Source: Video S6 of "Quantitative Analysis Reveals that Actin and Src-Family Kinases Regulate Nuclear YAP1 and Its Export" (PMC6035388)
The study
The authors use photobleaching, live imaging and mathematical modelling to measure how the transcriptional regulator YAP1 moves within and between the nucleus and cytoplasm of cultured mouse mammary fibroblasts, comparing normal fibroblasts (NF1) with carcinoma-associated fibroblasts (CAF1).

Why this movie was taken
It is a FLIP (fluorescence loss in photobleaching) experiment. Both lines stably express wild-type YAP1 fused to EYFP; brightness reports the amount of unbleached EYFP-YAP1. Top row: NF1; bottom row: CAF1. Left: greyscale; right: the same field in false colour, apparently blue for low and yellow to red/white for high intensity (no colour key given). The small square marks the spot in the nucleus of one cell that is bleached repeatedly, between every frame, after three pre-bleach images. An asterisk appears under the clock, probably to mark bleaching (not explained). Confocal imaging, about 2 s per frame, 150 frames, clock 0 to 301.30 s. Scale bar 10 µm.

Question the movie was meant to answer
During repeated bleaching of one nuclear spot, how does the EYFP-YAP1 signal change over time and space in the nucleus and cytoplasm of the targeted cell, and does this differ between NF1 and CAF1?

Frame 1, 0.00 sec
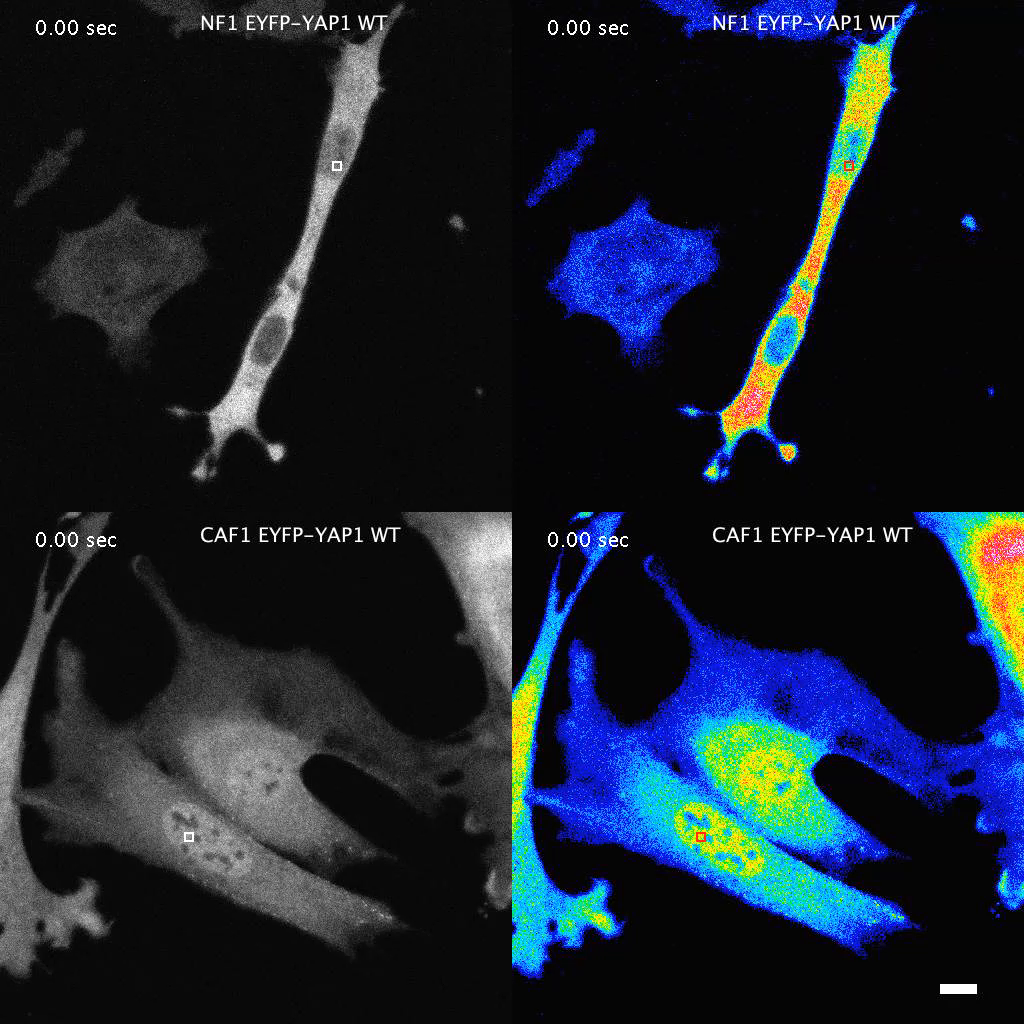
YAP1 carries mechanical and Hippo-pathway information to the genome. It has no DNA-binding domain of its own, so it works in the nucleus by binding partners such as TEAD. In other work, LATS phosphorylation promotes its retention in the cytoplasm through 14-3-3, while actomyosin tension favours nuclear accumulation. A fixed nuclear-to-cytoplasmic ratio can hide rapid import and export, and FLIP exposes that traffic: if molecules keep passing through the bleached nuclear spot, the nucleus should dim first, then the cytoplasm at a rate set by exchange across the nuclear envelope.

No bleaching has happened yet, so this is the steady state. In the targeted NF1 fibroblast, EYFP-YAP1 is mostly cytoplasmic and the nucleus is a dimmer oval. A second dim nucleus lies further along the same slender strand, which is either one binucleate cell or two cells end to end; loss of signal there could tell which. In the targeted CAF1 cell the balance is reversed, with the nucleus moderately brighter than the cytoplasm, consistent with more active YAP1. Dark patches in that nucleus are probably nucleoli, perhaps with some dense chromatin, that exclude the protein. Expression varies among neighbours, so the ratio within a cell means more than its absolute brightness. Untargeted cells serve as controls for imaging-related fading.

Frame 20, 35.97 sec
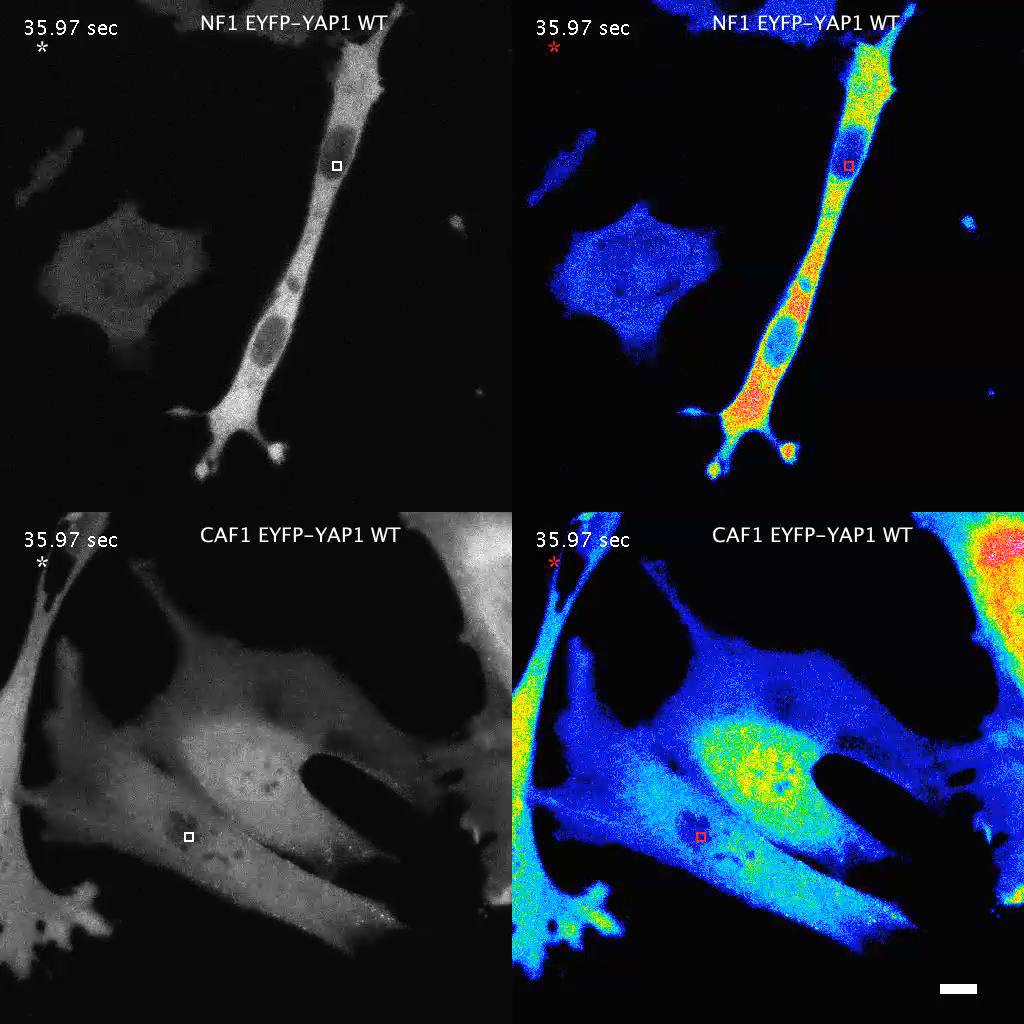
Most nuclear YAP1 is mobile, and in both cells the targeted nucleus empties faster than the cytoplasm refills it, so the nuclear envelope limits exchange. The NF1 nucleus, dim from the start, keeps about 60% of its signal at 18 s and just under half now. Loss begins around the spot and trails toward the opposite pole, so YAP1 takes tens of seconds to mix even in this small nucleus. The adjacent cytoplasm has lost only about 10%, which fits bleached YAP1 leaving and unbleached YAP1 entering, although the beam also bleaches cytoplasm above and below the nucleus.

In CAF1, loss also spreads outward from the spot. The region beside the spot is down to about 40%, as in NF1, while the far end, 11–13 µm away, still holds almost 80%. At matched distances from the spot the two nuclei have lost similar amounts, so the steeper CAF1 gradient so far mainly reflects a longer nucleus; transient binding, perhaps to TEAD on chromatin, could add to it but is not needed. The overall nuclear excess is gone, while the cytoplasm has changed little.

The neighbouring CAF1 nucleus stays bright, ruling out general fading as the main cause. The second NF1 nucleus and its surroundings are also nearly unchanged, but diffusion over roughly 55 µm could take minutes, so one cell or two remains unresolved.

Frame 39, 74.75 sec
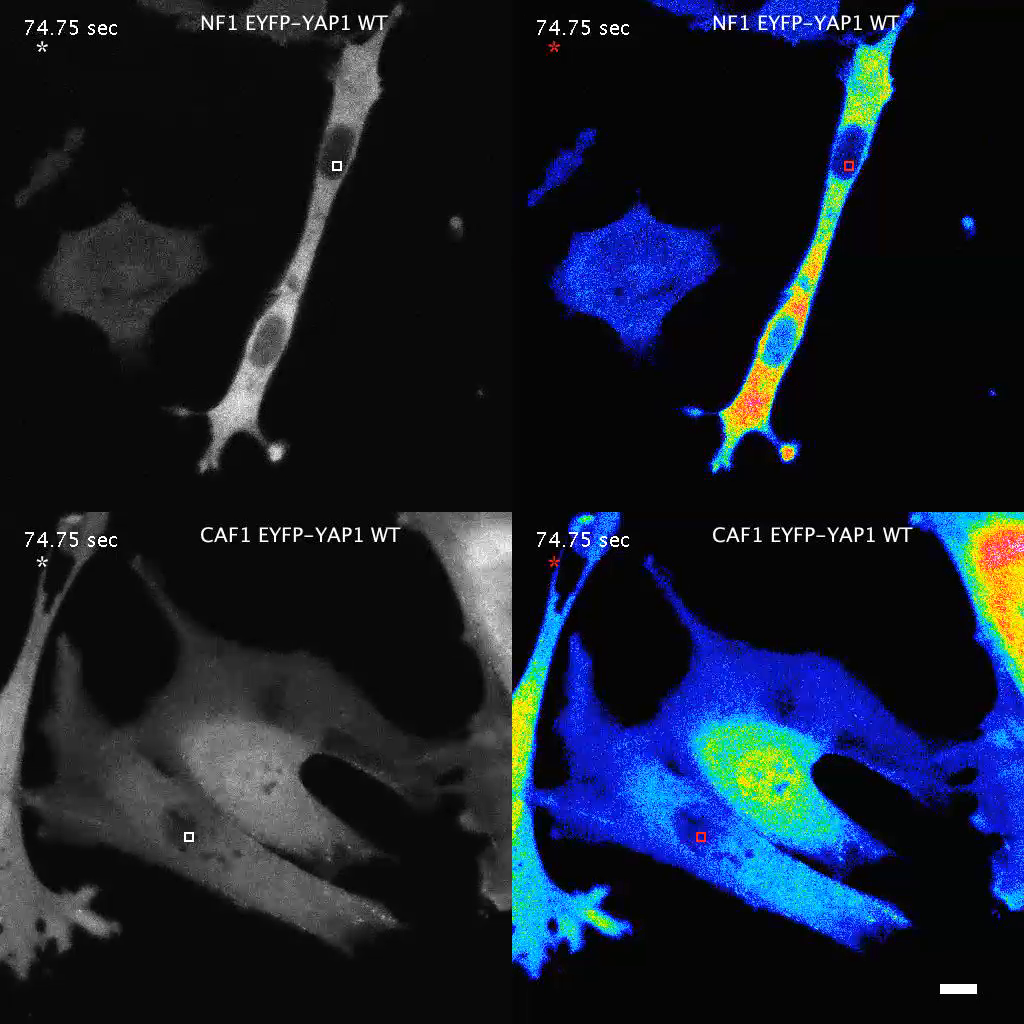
Loss is now reaching the cytoplasm. In NF1 the targeted nucleus keeps emptying, from just under half to about 30% of its starting signal, and it is now almost even from end to end. It acts as a sink: unbleached YAP1 entering it is soon bleached, and the cytoplasm on both sides has dropped to about 80%. The strand beside the nucleus is lowest and signal rises toward the far end, where the second nucleus has barely changed. Diffusion along this narrow cell therefore adds a delay to envelope crossing. The lack of a clear step favours shared cytoplasm only weakly, since expression may have been uneven from the start.

In CAF1 the far part of the nucleus loses its remaining excess, and the nucleus as a whole is now dimmer than the cytoplasm, at about half its starting signal. Even the YAP1 that lagged was thus mostly mobile, but the far end still holds almost twice the fraction left near the spot, an unevenness that NF1 has lost. The longer nucleus, or brief binding that slows mixing, could explain this. The cytoplasm around it also fades to a little over 80%. The shallow nuclear boundary could mean faster refilling or less complete bleaching of a larger nucleus than in NF1; beam bleaching above and below the nucleus also blurs the comparison. The neighbouring bright nucleus fades little, so the loss is mainly local.

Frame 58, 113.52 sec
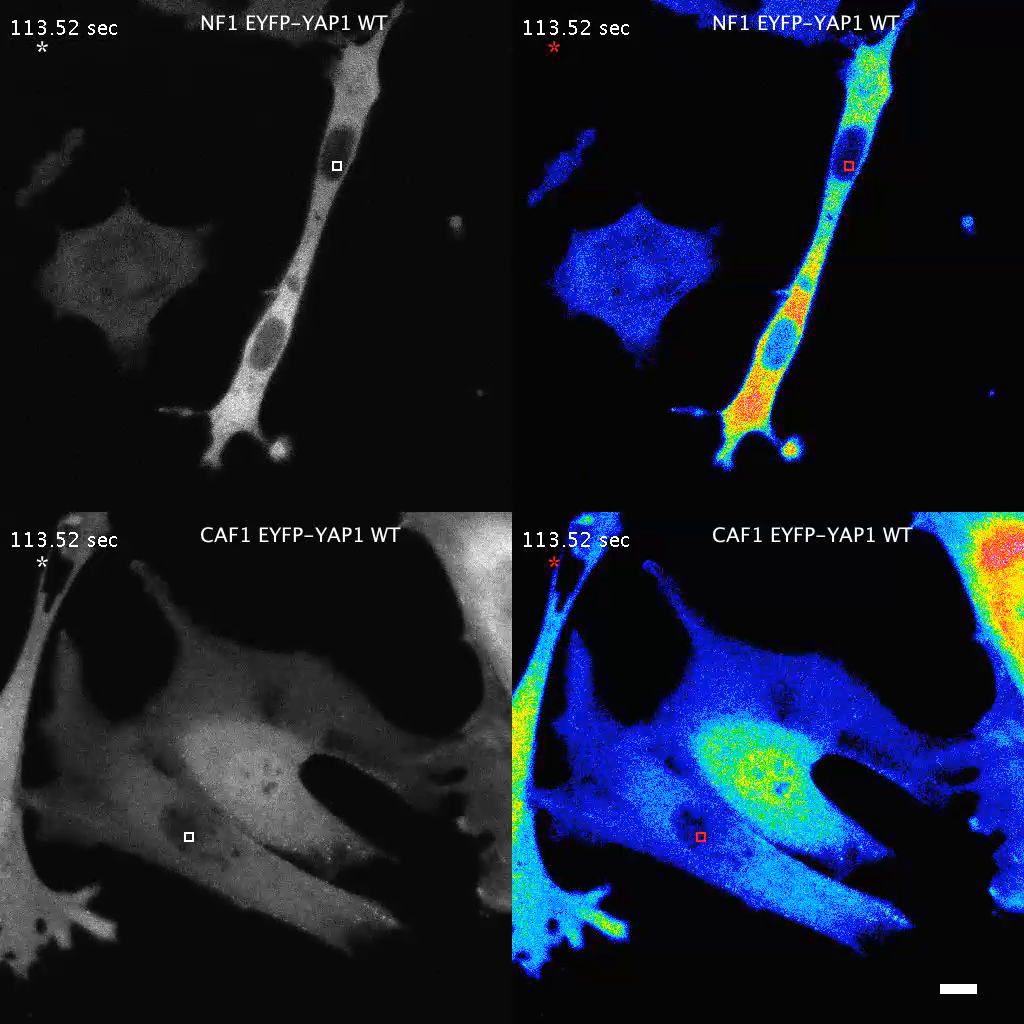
YAP1 supply from the cytoplasm, rather than mixing inside the nucleus, increasingly sets the rate of loss, at least in NF1. There the targeted nucleus holds about a quarter of its signal and falls little faster than its cytoplasm, because entering EYFP-YAP1 is bleached nearly as fast as it arrives. The cytoplasm on its two sides drains almost in parallel, to about 70–75%, while the untargeted NF1 cell keeps over 90%. The far region and its nucleus have lost no more than that untargeted cell. A contrast is appearing at a small dim body on the strand, about 16 µm short of the second nucleus: the near side has lost almost a fifth of its signal and the far side almost none. This begins to favour a barrier there, perhaps the junction of two cells. A small spike, probably actin-driven, has grown from the cell edge beside that body.

In CAF1 the targeted nucleus falls to about 40% and its cytoplasm to about 74%, with the distal arm brightest. The far end of the nucleus still keeps more signal than the spot region, so mixing is not yet complete. The neighbouring bright CAF1 nucleus dims slightly too, but much more slowly, so imaging-related fading is the smaller part of the loss.

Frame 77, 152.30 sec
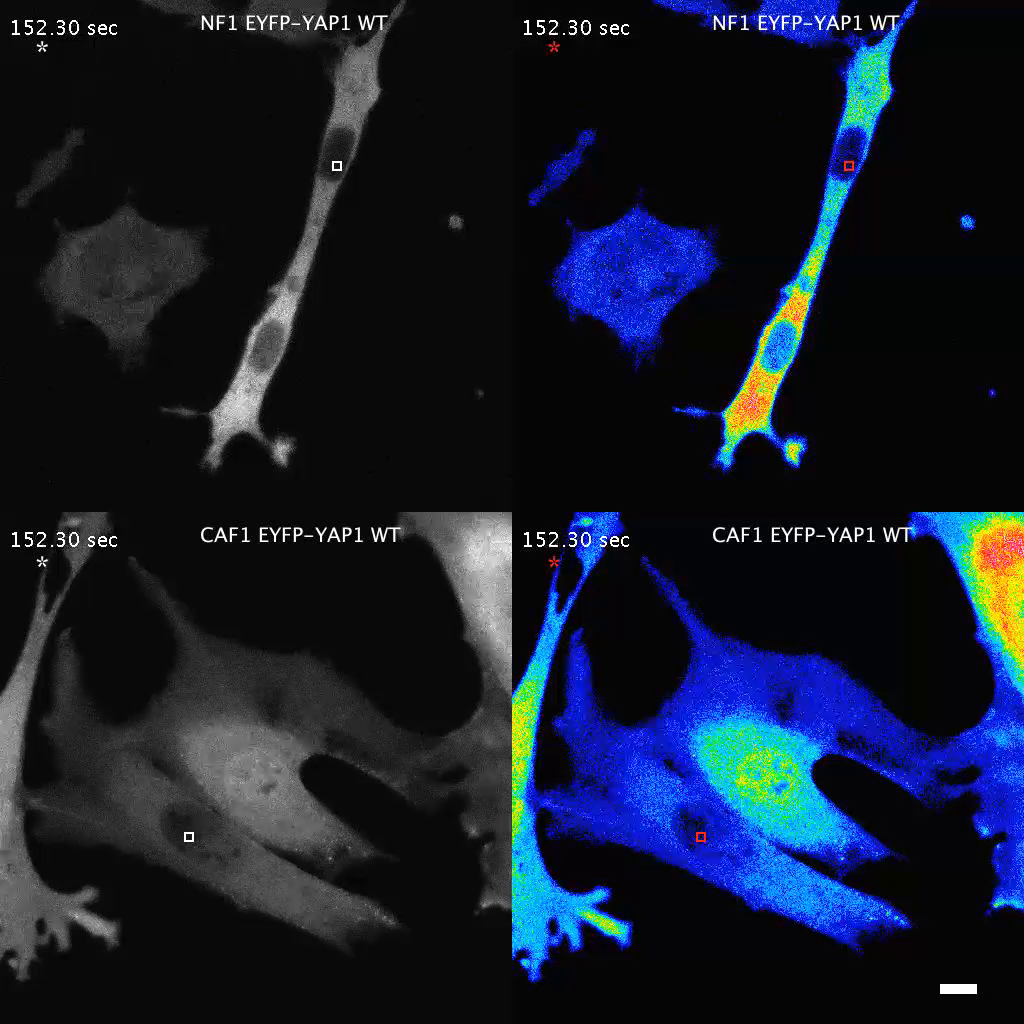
Both cells continue a steady, supply-limited loss, with no new phase. In NF1 the targeted nucleus holds about a fifth of its original signal and its brightness relative to the cytoplasm has nearly stopped falling, at about 0.2. Nuclear entry and removal are therefore close to balance while the whole targeted compartment drains, although out-of-focus cytoplasm probably contributes some of that remaining nuclear light. The strand and the short end beyond the nucleus fall together to roughly 60–70%. Beyond the dim body on the strand the cytoplasm keeps about 95%, against about 75% just before it. A step this abrupt is hard to maintain by slow diffusion through open cytoplasm, so a restricted connection or two abutting cells now seems likely. The small spike beside the dim body is already shortening.

In CAF1 the nucleus is darkest around the spot and still blends into the cytoplasm on its far side, consistent with continued entry of YAP1 and incomplete mixing. The cytoplasm loses about a tenth of its remaining signal in this interval while the untargeted neighbour hardly changes, so most of this loss belongs to the bleached cell, through nuclear exchange and direct beam bleaching of cytoplasm.

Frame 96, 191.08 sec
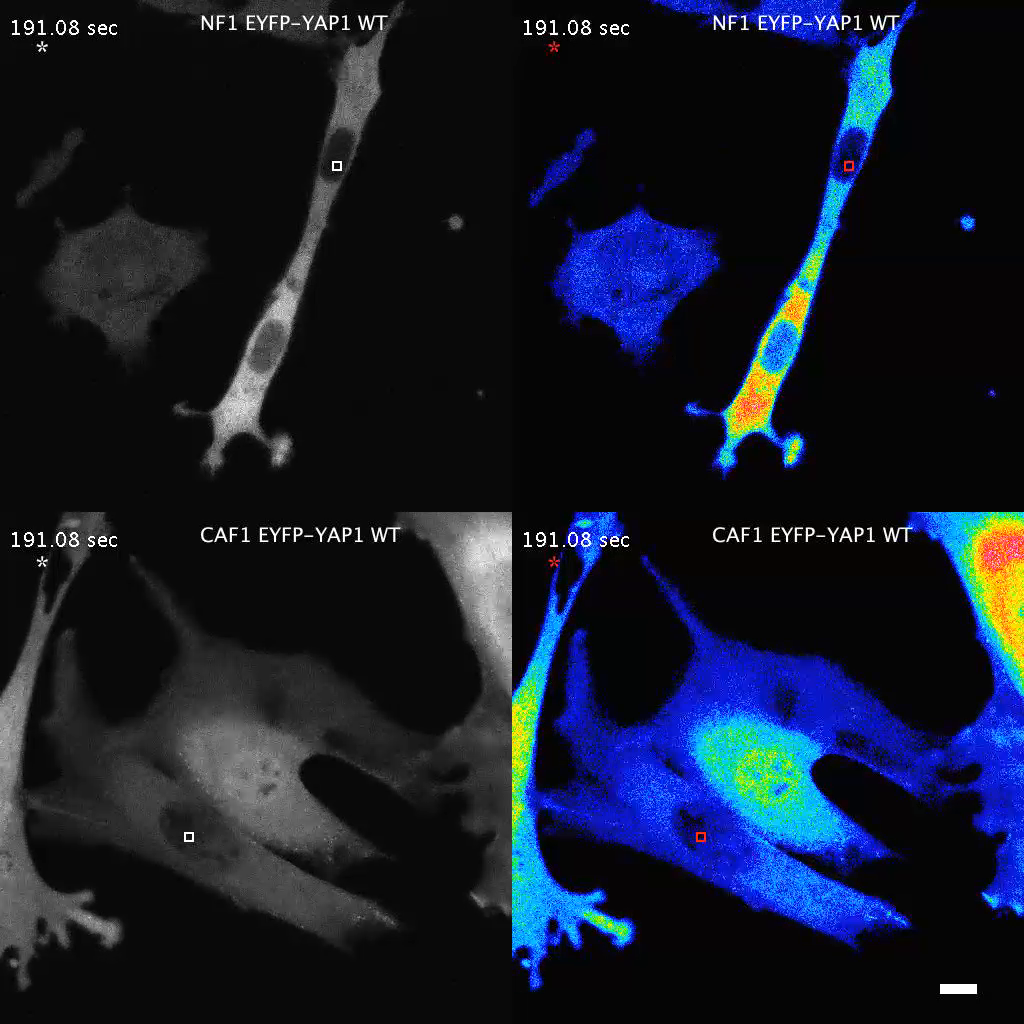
Both cells keep losing EYFP-YAP1 at a steady pace, with cytoplasmic supply still feeding the bleached nucleus. In NF1 the nucleus stays at about a fifth of the cytoplasmic level while the strand and the short end beyond it each fall by nearly another tenth, to about 60%. A constant ratio in a draining cell is what balanced entry and removal should give, and YAP1 is reaching the sink from both sides. The far end and second nucleus again change no more than the untargeted cell. Their reservoir is therefore not feeding the sink measurably, which distance alone cannot easily explain after three minutes, and the step at the dim body persists. Two abutting cells now look more likely than one continuous cytoplasm. The far end also reshapes its fine processes, so it is still active.

In CAF1 the targeted nucleus now shows as a clearer dark oval, including on the far side that earlier blended into the cytoplasm. Intranuclear mixing has continued to drain that side, leaving the envelope as the more visible barrier, though the far end still keeps more of its starting signal than the spot region. The surrounding cytoplasm falls to about 60%, and the distal arm stays brightest. The untargeted neighbour fades much less, so imaging accounts for only a minor part.

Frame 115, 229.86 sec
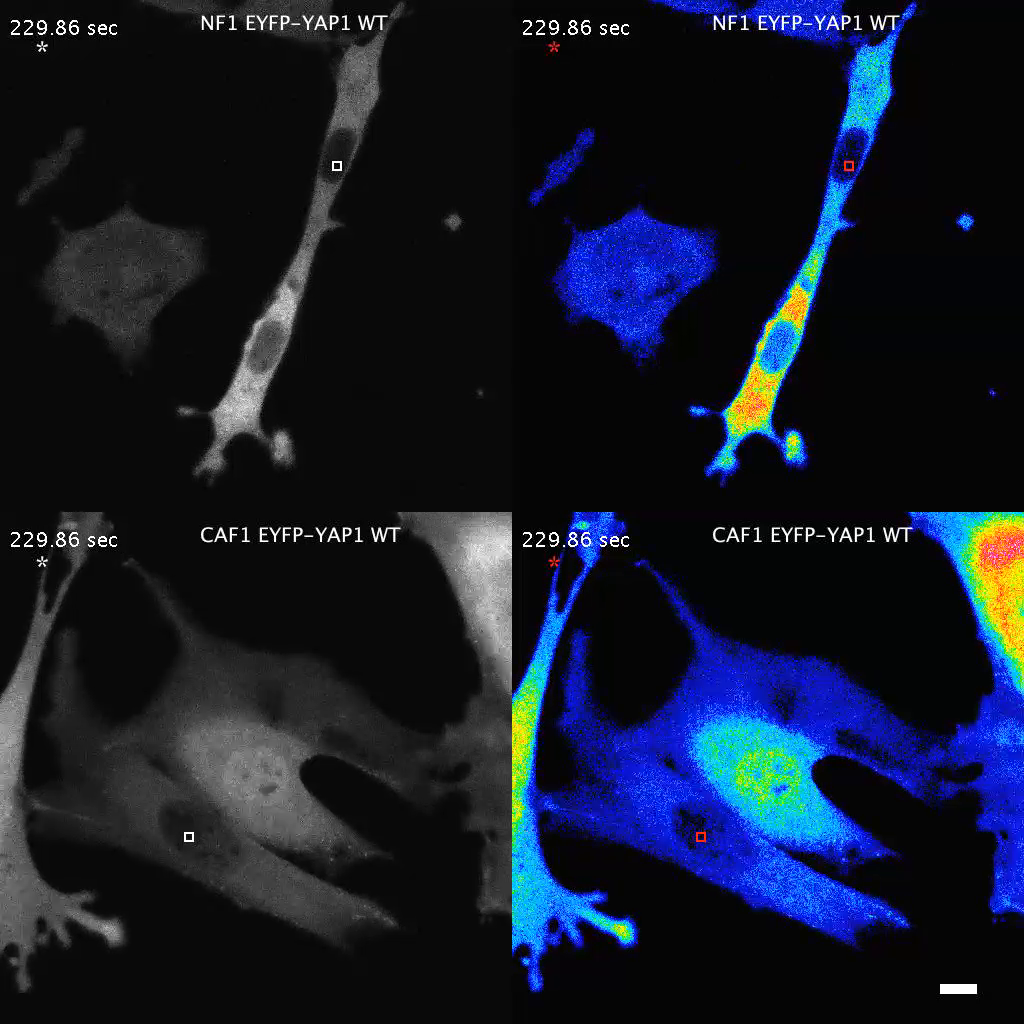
Both cells remain in the supply-limited phase, and the loss is still substantial: the targeted cytoplasm gives up about another tenth of its remaining EYFP-YAP1 in each cell, several times the fading of untargeted neighbours. In NF1 the short end and the adjoining strand are now at about 55–60%, so unbleached YAP1 still enters the sink from both sides. The far segment keeps at least as large a share of its signal as the untargeted cell, and the step at the dim body is sharp, which again favours two abutting cells or a sealed bridge without proving either. The second nucleus has drifted about 2.5 µm away from the targeted one since the start. From about 200 s the strand puts out a lateral spike, now several micrometres long and probably actin-driven, so the cell stays active during bleaching.

In CAF1 the nucleus has settled at a little over half the cytoplasmic level, so here too entry and removal are now nearly balanced. The higher plateau than in NF1 fits one bleached spot clearing a larger nucleus less completely, as well as faster refilling or more out-of-focus light, so it cannot by itself be read as faster import. The untargeted neighbour keeps its nuclear excess and dims little, which supports a continuing local drain.

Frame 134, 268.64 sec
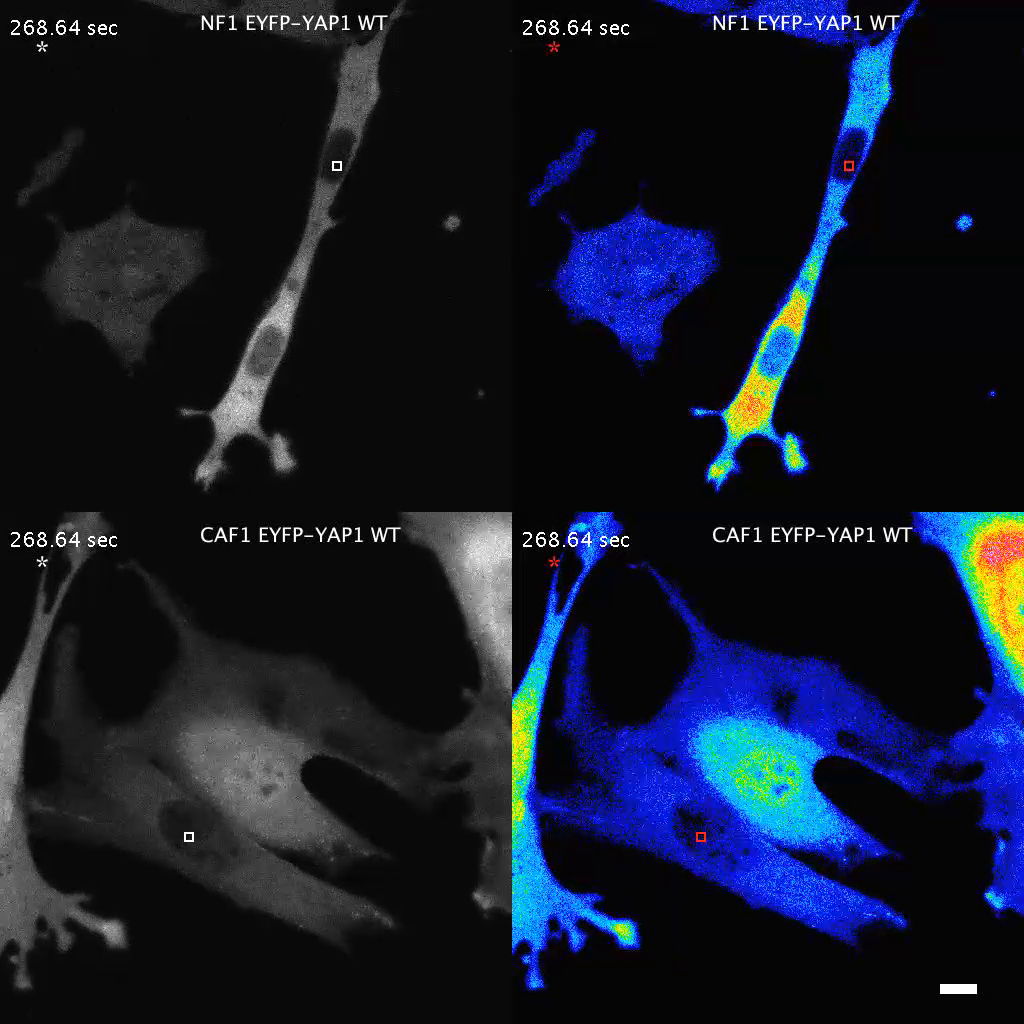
The steady loss continues in both cells without a new phase. In NF1 the short end beyond the targeted nucleus and the adjoining strand fall to about half of their starting signal, while the nucleus stays at about a fifth of the cytoplasmic level, so the remaining YAP1 is still entering and being bleached. The second nucleus and the cytoplasm around it hold their signal, which keeps the two-cell reading favoured but unproven. That nucleus moves faster now, about 1.5–2 µm away from the targeted one in this interval, and the cytoplasm beside it shifts in the same direction. One process tip at that end enlarges and brightens, probably because cytoplasm thickens there or the tip moves into focus. The lateral spike on the strand was longest at about 240–250 s and has since shortened toward a bump, so this protrusion was short-lived.

In CAF1 the targeted nucleus remains a dark oval at a little over half the level of its cytoplasm, which has dropped to about half of its start. The untargeted neighbour loses only a few percent in the same interval and keeps its nuclear excess, so imaging explains a small part of the decline and the bleached nucleus, with the beam's path through the cytoplasm, explains most of it.

